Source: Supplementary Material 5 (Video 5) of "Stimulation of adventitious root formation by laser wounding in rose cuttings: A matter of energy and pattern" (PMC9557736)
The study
The authors use a CO2 laser to remove bark tissue from leafy single-node rose stem cuttings in strip or ring patterns, with or without the auxin IBA, and evaluate adventitious root formation.

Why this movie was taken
It follows one cutting of the rootstock Rosa canina 'Pfänder' R02-6, laser-marked at 5.9 J/cm2 with two lengthwise strips (one on the axillary bud side, one opposite; each 14.0 x 1.7 mm), without IBA. The dark lines on the two sides of the stem are probably these strips; which is the bud side is not stated. Single view of the cutting base in a hydroponic photobox, by webcam under LED light. No fluorescent marker or stain is described. The camera travels between cuttings, so position may shift. One picture every 2 h; culture lasted 28 days, but the exact span of this file is unsure. No clock or scale bar.

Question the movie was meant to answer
What, if anything, changes at the laser-marked regions and the cut base over time, when and where, and do roots appear?

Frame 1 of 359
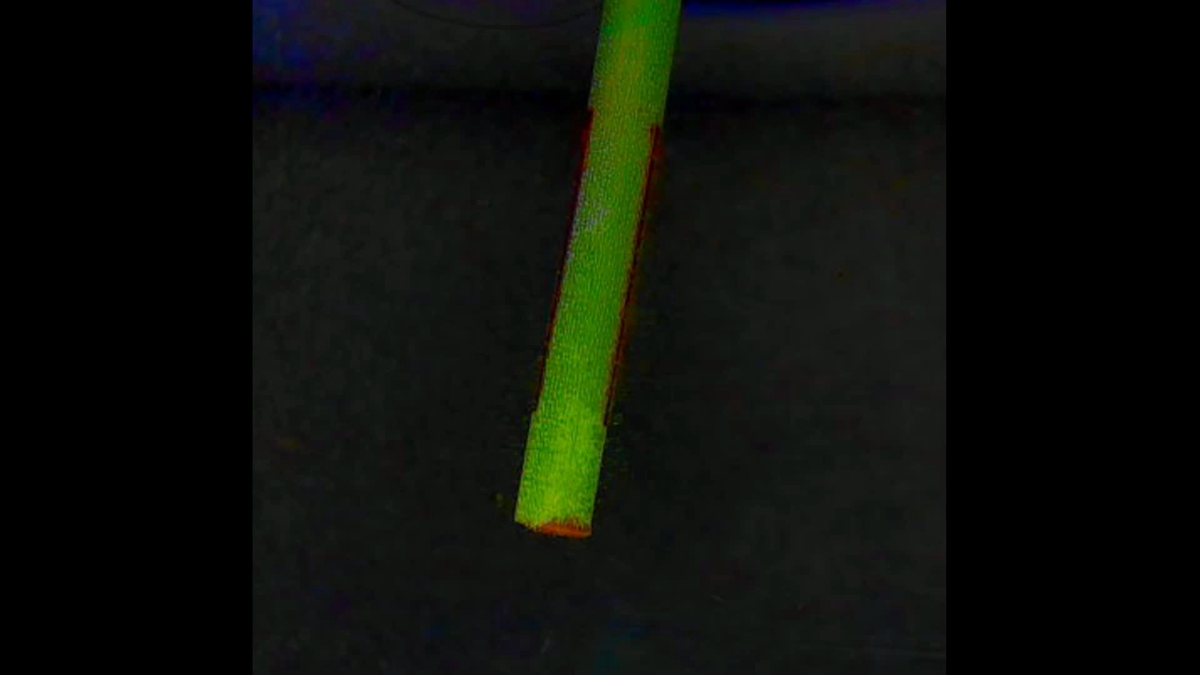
This rose cutting must rebuild a root system from stem tissue. Its bark, comprising epidermis, cortex, a sclerenchyma layer and phloem, surrounds the cambium, the xylem and a central pith. In stem cuttings generally, a retained leaf and bud supply sugars and auxin that move down through the phloem and cambial region, and severing the stem tends to hold them at the base (PMC3653114). In this rootstock, however, free auxin fell within a day of cutting and laser strips did not change that course, although jasmonate rose locally in the laser wounds and auxin stayed higher on the bud side (PMC11682910). Such signals can prompt cells near the cambium and phloem to divide, forming callus or root founder cells.

The two laser strips add long wound edges partway up the stem while leaving bark bridges between them, so downward transport probably continues to the base. With no IBA applied, any response must rely on the cutting's own auxin. The test is whether the strips, the cut base or both become sites of regeneration.

At present the cutting has not visibly responded. The bark between the strips is intact and chlorophyll-rich. Dark tissue, probably charred or oxidised, lines both flanks, and the stem outline steps inward at the strips' lower ends, consistent with bark removal. The cut rim is sharp, its exposed face discoloured, with no callus swelling or roots. The strips' depth relative to the cambium cannot be judged here.

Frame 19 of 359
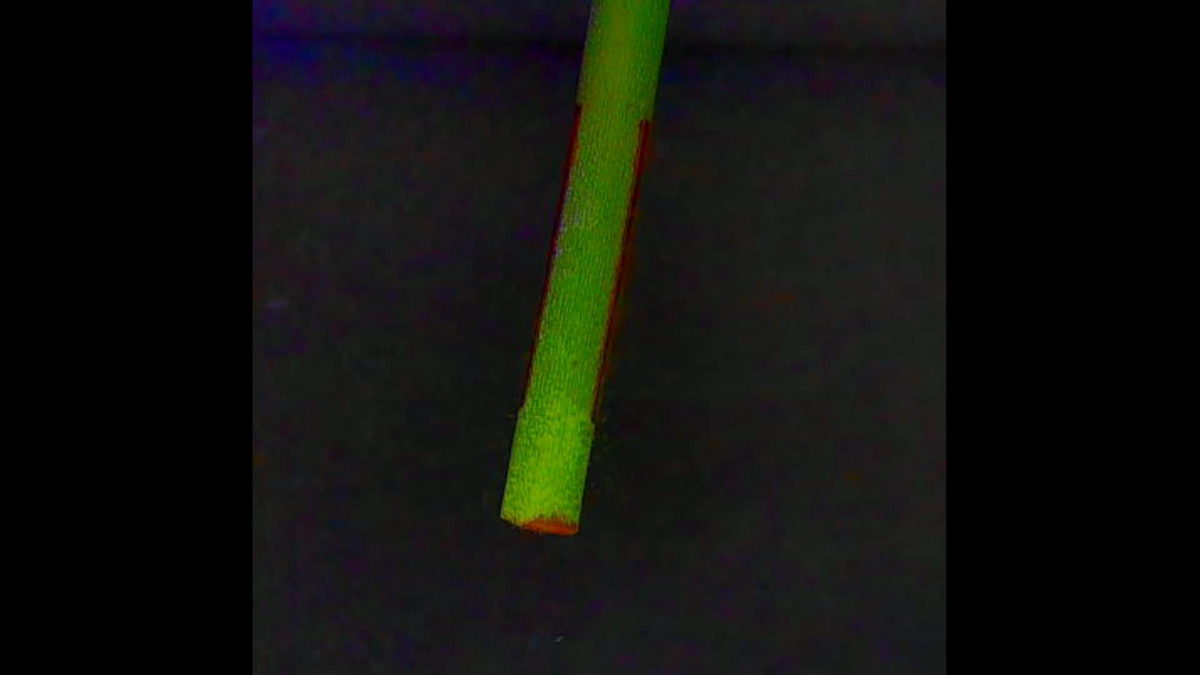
The cutting shows no outward regeneration over this stretch. Most pictures are shown twice, so at one new picture every two hours it covers about 20 hours. The cut rim stays sharp, the steps at the lower ends of the strips keep their profile, and no callus or root breaks the bark. The cut face shows slightly more, but the stem also shifted between pictures, so this is not evidence of swelling.

This fits the early phase in rose and other cuttings, where wound signalling and the switch of cambial-zone cells back to division precede any visible bulge. Such work could be under way here, hidden beneath the bark, but this view cannot confirm it. The bark bridge between the strips keeps its chlorophyll and firm outline, and browning has not spread visibly from the wound edges, so the laser damage seems to have stayed local, without progressive tissue death so far.

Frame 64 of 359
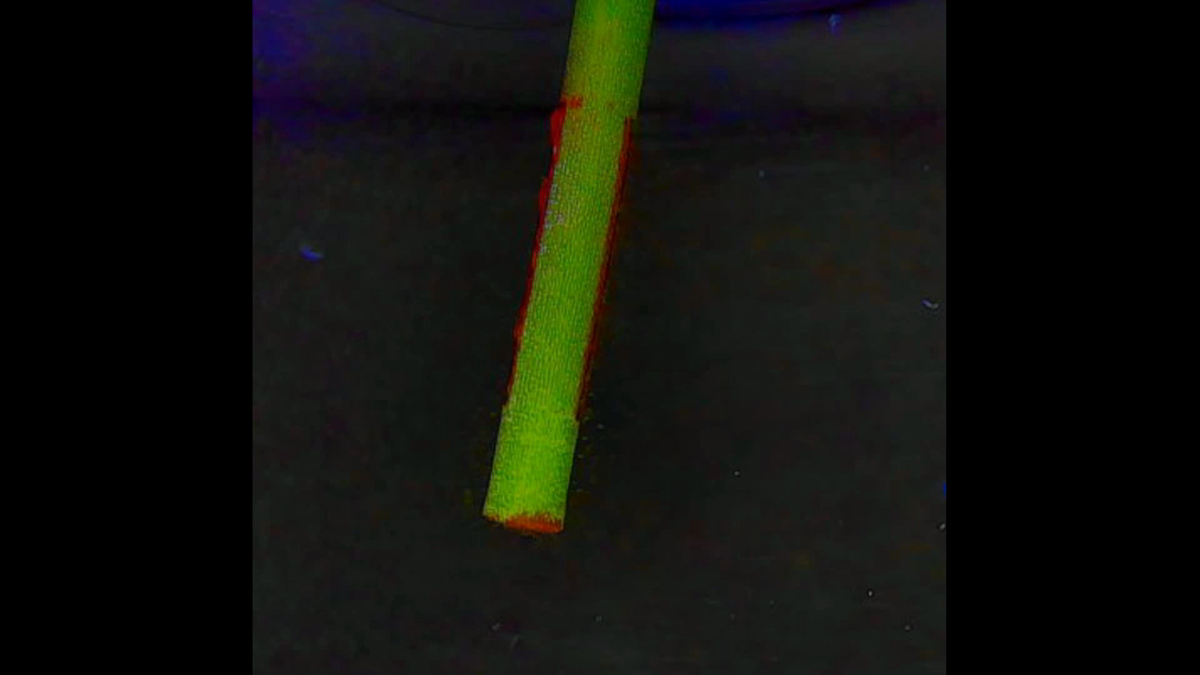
The cutting makes its first visible local response along one laser strip, not at the cut base. Between roughly 40 and 70 hours, that strip's smooth, thin margin becomes lumpy: a swelling rises first at the leafward end, a second follows just below it and smaller ones farther down, and the leafward one grows largest. The opposite strip changes far less, and the cut rim stays sharp with no callus or roots.

The swellings are probably early wound callus, made by surviving cambial-zone or phloem parenchyma cells dividing and enlarging beneath the damaged layer; in this rootstock, callus begins within the first week after laser wounding (PMC11682910). Sugars arriving from above and held up where the strip interrupts the bark could favour the leafward end, but this is a guess. Wet, charred tissue swelling or peeling could look similar; continued growth would favour callus.

A dark patch also appears on the bark beside that end at about 50 hours, abruptly from one picture to the next, and then persists. It is probably local cell death with phenolic oxidation, so damage is no longer strictly confined to the strip. The rest of the bark bridge keeps its chlorophyll.

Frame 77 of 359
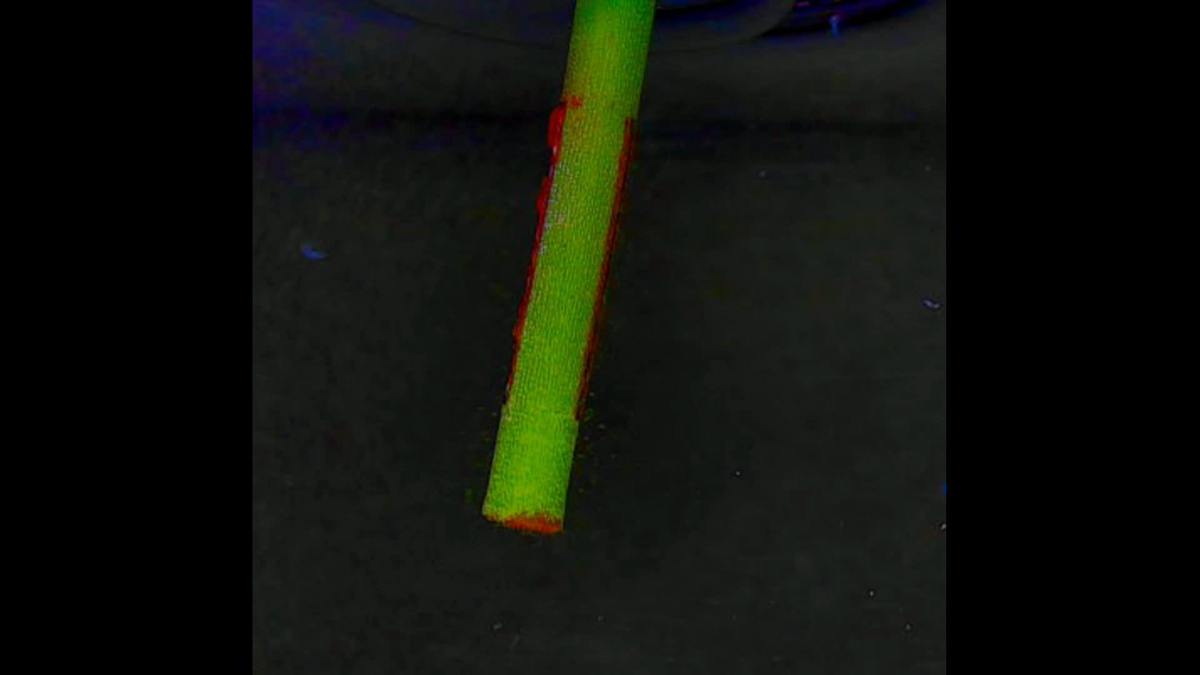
The cutting holds its early wound response at the same strip, with little further outgrowth over about 14 hours (nominally 2.9 to 3.5 days from the start). The leafward swelling becomes at most slightly broader and rounder, and the smaller swellings keep their places and sizes. A faint pale speck first shows at the strip's lower end, and pale tissue or a lit edge shows just below the leafward swelling. The opposite strip stays thin.

This near-pause does not settle whether the swellings are callus. Dividing callus could be thickening slowly or remodelling inside, whereas charred tissue that had taken up water and lifted would also stop changing once fully wet. Fourteen hours is also short for plant cell division, so slow growth may simply not be resolved.

The dark patch beside the leafward end persists without clear spread, and the neighbouring bark keeps its chlorophyll, so cell death there seems contained. The cut base still shows no callus rim or roots; any founder-cell divisions there would remain hidden.

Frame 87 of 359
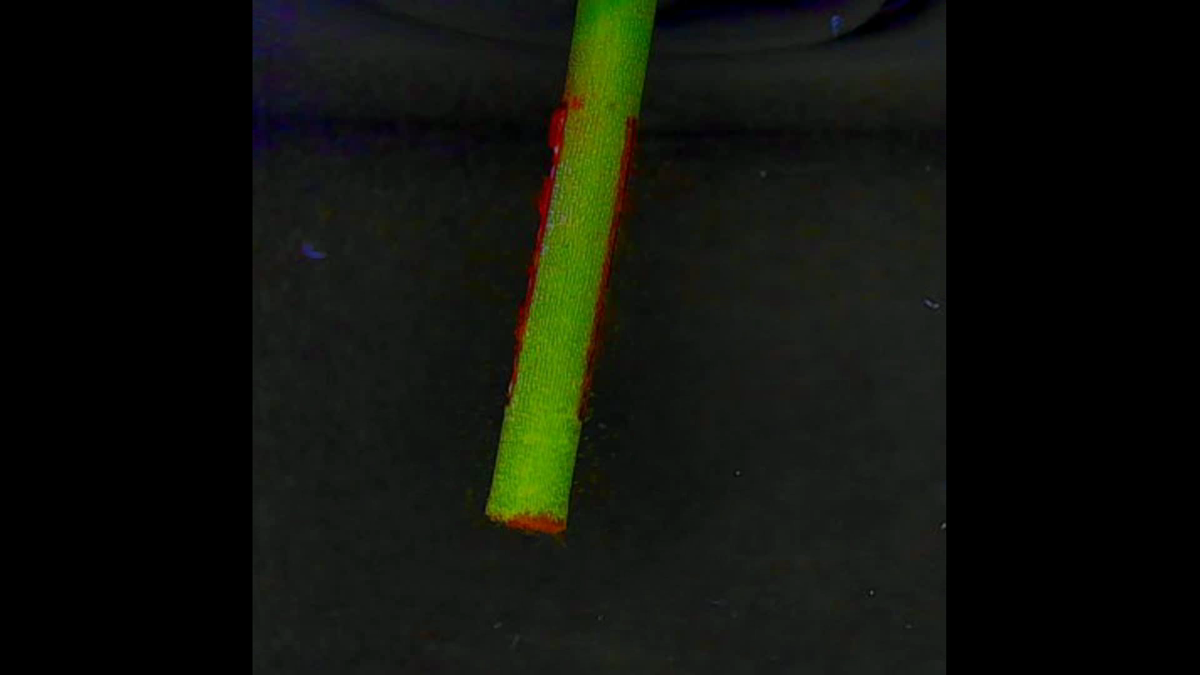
The cutting begins to show pale tissue along the more reactive strip over these 12 hours (nominally 3.5 to 4 days), although the dark swellings keep roughly their sizes. A pale spot at the strip's lower end becomes distinct and starts to alter the wound outline, and pale flecks appear inside the leafward swelling and along the middle of the strip. Young callus is typically pale because its new, thin-walled cells lack chlorophyll and phenolic pigment, so surviving inner-bark or cambial-zone cells may be pushing up between pieces of the dead layer. Wet or lifted edges could look similar at this stage.

The opposite strip looks at most slightly thicker and less even in its upper half, barely beyond the variation between pictures.

The dark patch near the leafward end has not clearly spread, and the bark bridge remains chlorophyll-rich and firm, so tissue damage still seems contained. The cut rim bears no clear callus or roots, though a very fine thread now trails from one side; in cuttings generally, root primordia can form inside the stem before anything emerges, so this does not rule out hidden initiation.

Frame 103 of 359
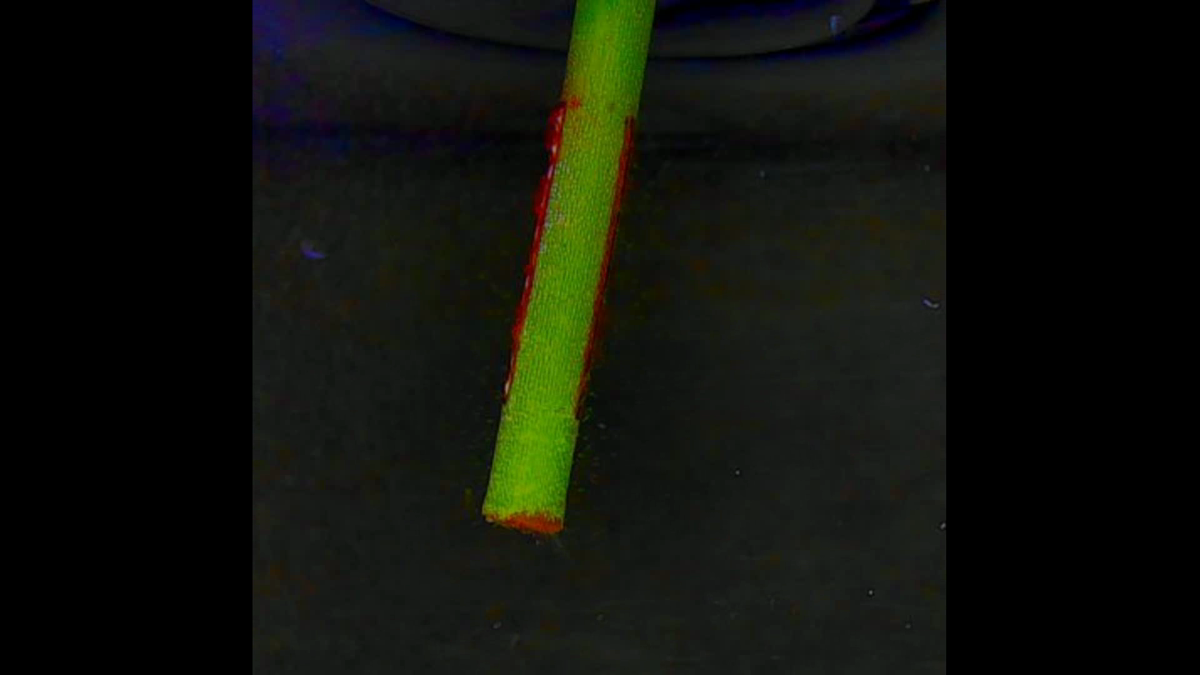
The cutting exposes more pale tissue, now at two kinds of wound. Over these 18 hours (nominally 4 to 4.75 days), the pale flecks along the more reactive strip lengthen and brighten into a broken line, clearest at the leafward swelling, mid-strip and the lower end. At the cut base, a small pale bead appears at one corner of the rim, where the first sign was only a brown-ringed spot.

Both suit young callus. Cambial-zone or inner-bark cells at the wound edges could be dividing and parting the dead surface layer, and the same tissue ring is exposed at the basal cut. Wet highlights or a lifting bark edge remain possible; continued outward growth would decide it.

The opposite strip shows no comparable line, so the response of the two strips remains uneven. The dark leafward patch stays contained and the bark bridge keeps its chlorophyll. The cut rim bears no root, and the fine thread beneath it is far too thin to be a typical one.

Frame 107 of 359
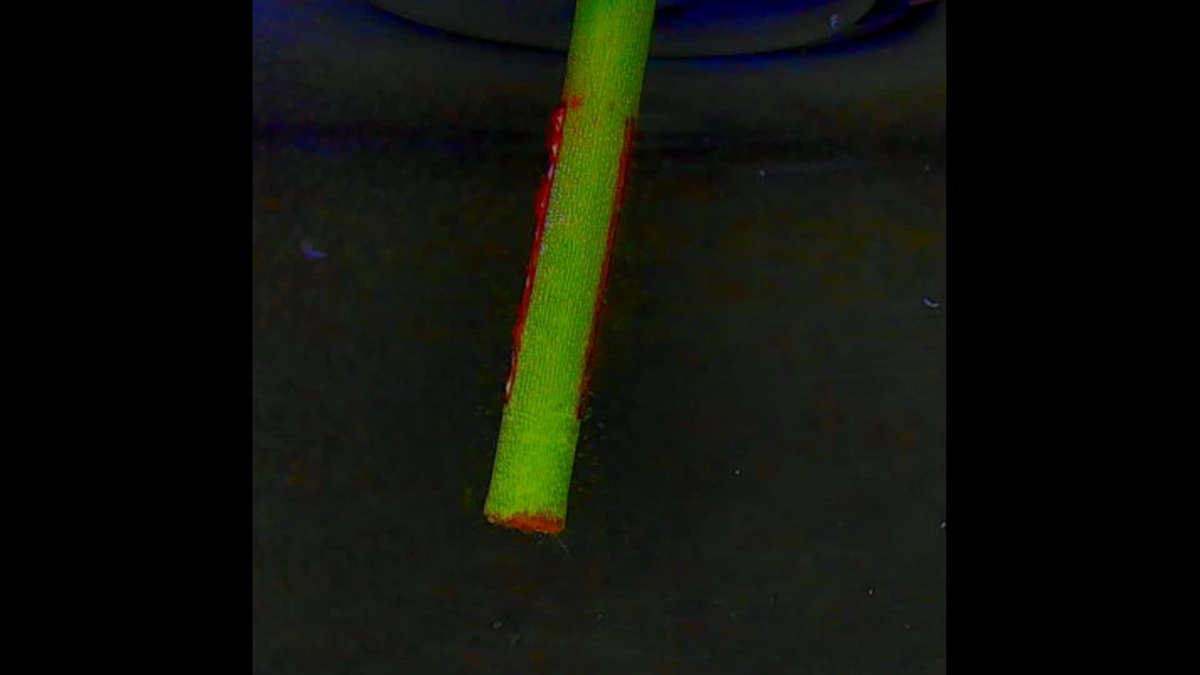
The cutting shows no clear new outgrowth along the strips over these four hours (nominally late on day 5 of the record). Along the more reactive strip, the pale flecks stay at the same points beside the leafward swelling, mid-strip and at the lower end. Their persistence argues against a passing water droplet, but a stable wet edge or lifted bark would persist too, so young callus remains only probable. Four hours is also far too short for callus to show growth: cells commonly need most of a day to divide.

The opposite strip remains thin, the dark leafward patch has not spread, and the bark bridge keeps its chlorophyll, so the tissue between the wounds appears to be surviving. The pale bead at one corner of the cut rim persists as well, which fits tissue fixed to the stem. A faint thread below the opposite side of the rim is far too fine for a typical rose adventitious root and may be exudate, a loosened fibre or microbial growth.

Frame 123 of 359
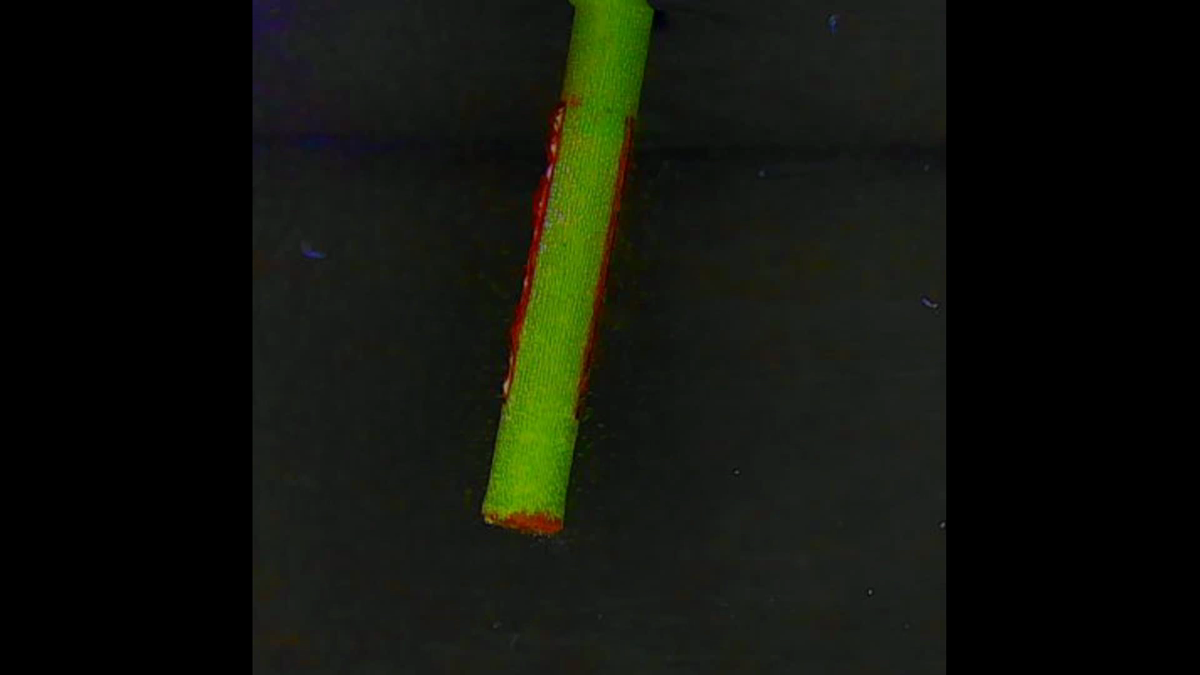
The cutting adds tissue slowly at both the strip and the cut base over these 18 hours (nominally 4.9 to 5.7 days). Along the more reactive strip, the pale spots keep their places, and those at the leafward swelling and the lower end look broader and brighter. At the cut base, the pale bead at one corner of the rim grows into a rounded, cream bulge. Steady outward growth at fixed points on two separate wounds favours islands of young callus over lifted, wetted edges.

The opposite strip stays thin, and the bark bridge remains firm and chlorophyll-rich. The stem above the strips looks darker, but this begins as the backdrop and lighting change, so it is not evidence of altered pigment.

The fine thread below the rim trails longer for a while, then is lost within hours, leaving only diffuse fuzz. A root would thicken and stay, so a loose filament of mucilage, fibre or microbial growth fits better. No root appears.

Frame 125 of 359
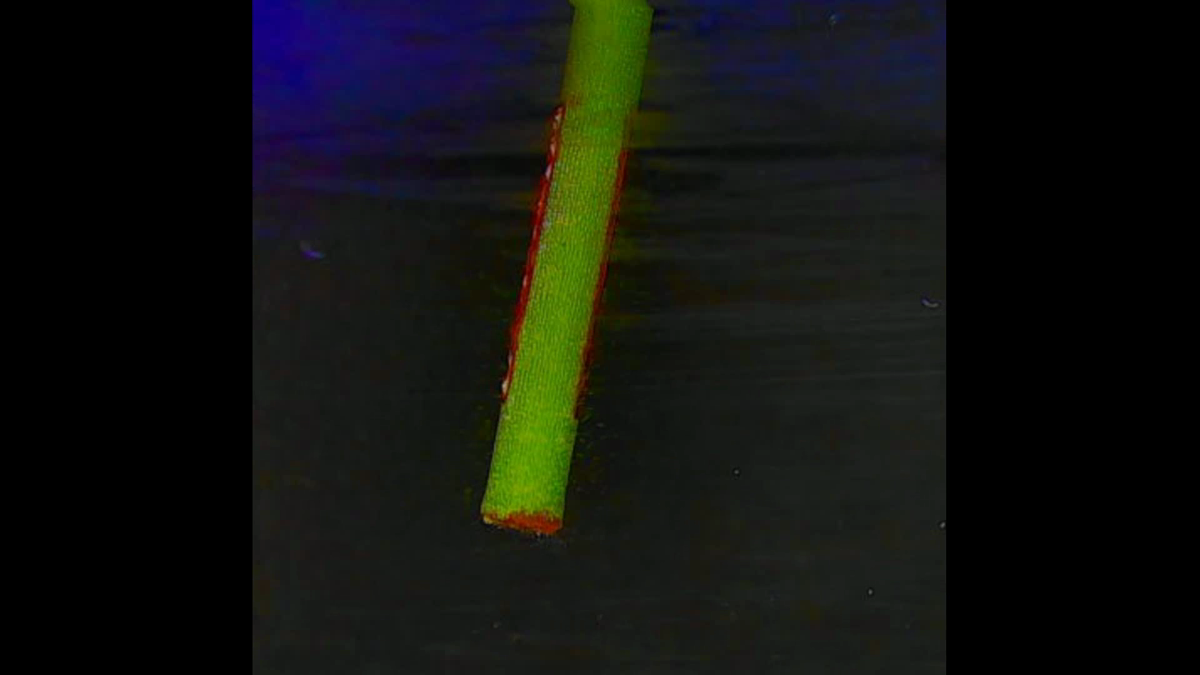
The cutting shows no real regeneration over these two hours (nominally day 5.7), which is expected: plant callus cells commonly take most of a day or longer to divide, so even active growth would add too little tissue to resolve here. Along the more reactive strip, the pale spots near the leafward swelling, mid-strip and at the lower end keep their places and sizes. Their stability through a change in lighting suggests they are fixed structures, not passing highlights.

The upper end of the opposite strip and the dark leafward patch look fainter, but a haze crosses the upper stem at the same time, so this is not evidence of healing or pigment loss. Below it, the bark bridge remains firm and chlorophyll-rich. The cut rim keeps its small cream bulge at one corner, probably young callus, and bears no root; founder-cell activity inside the stem would remain hidden.

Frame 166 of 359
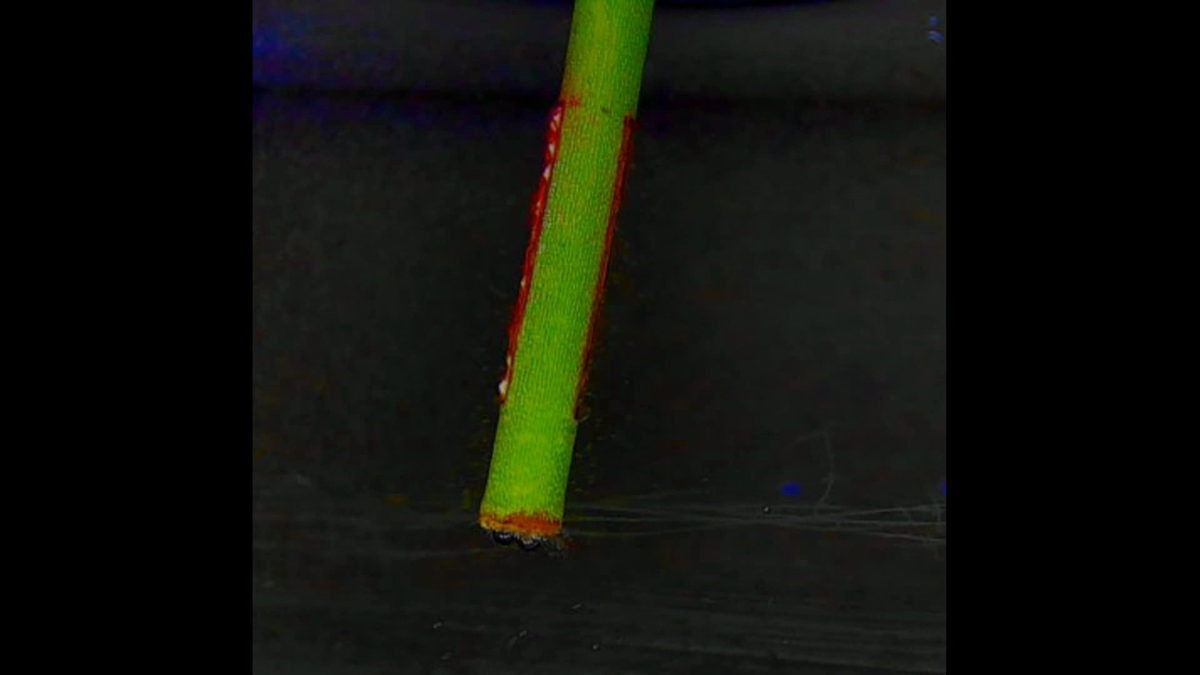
The cutting is probably making callus at both the more reactive strip and the cut base over these 46 hours (nominally 5.7 to 7.7 days). At the strip's lower end, the pale spot rounds into a knob about 0.4 mm wide that protrudes beyond the wound margin. At the base, the cream bulge at one corner spreads along the rim until pale tissue lines about half of it, and the rim becomes deeper and slightly wider than the stem. Dividing inner-bark or cambial-zone cells would produce this slow, local outgrowth, which lifted edges explain less well. There is no elongating tip at either place, so nothing yet looks like a root.

The leafward spots stay clear but change little. The opposite strip bears no pale outgrowth. The dark leafward patch and the opposite strip's upper end reappear once the haze clears, so their fading was optical. The bark bridge keeps its chlorophyll.

From about day 7, rounded, glassy beads appear beneath the cut, probably gas bubbles. Fine fuzz also gathers at one side of the rim. Fine threads extending sideways from the base area are too thin for typical rose roots, and may be fibres, microbial filaments or surface lines.

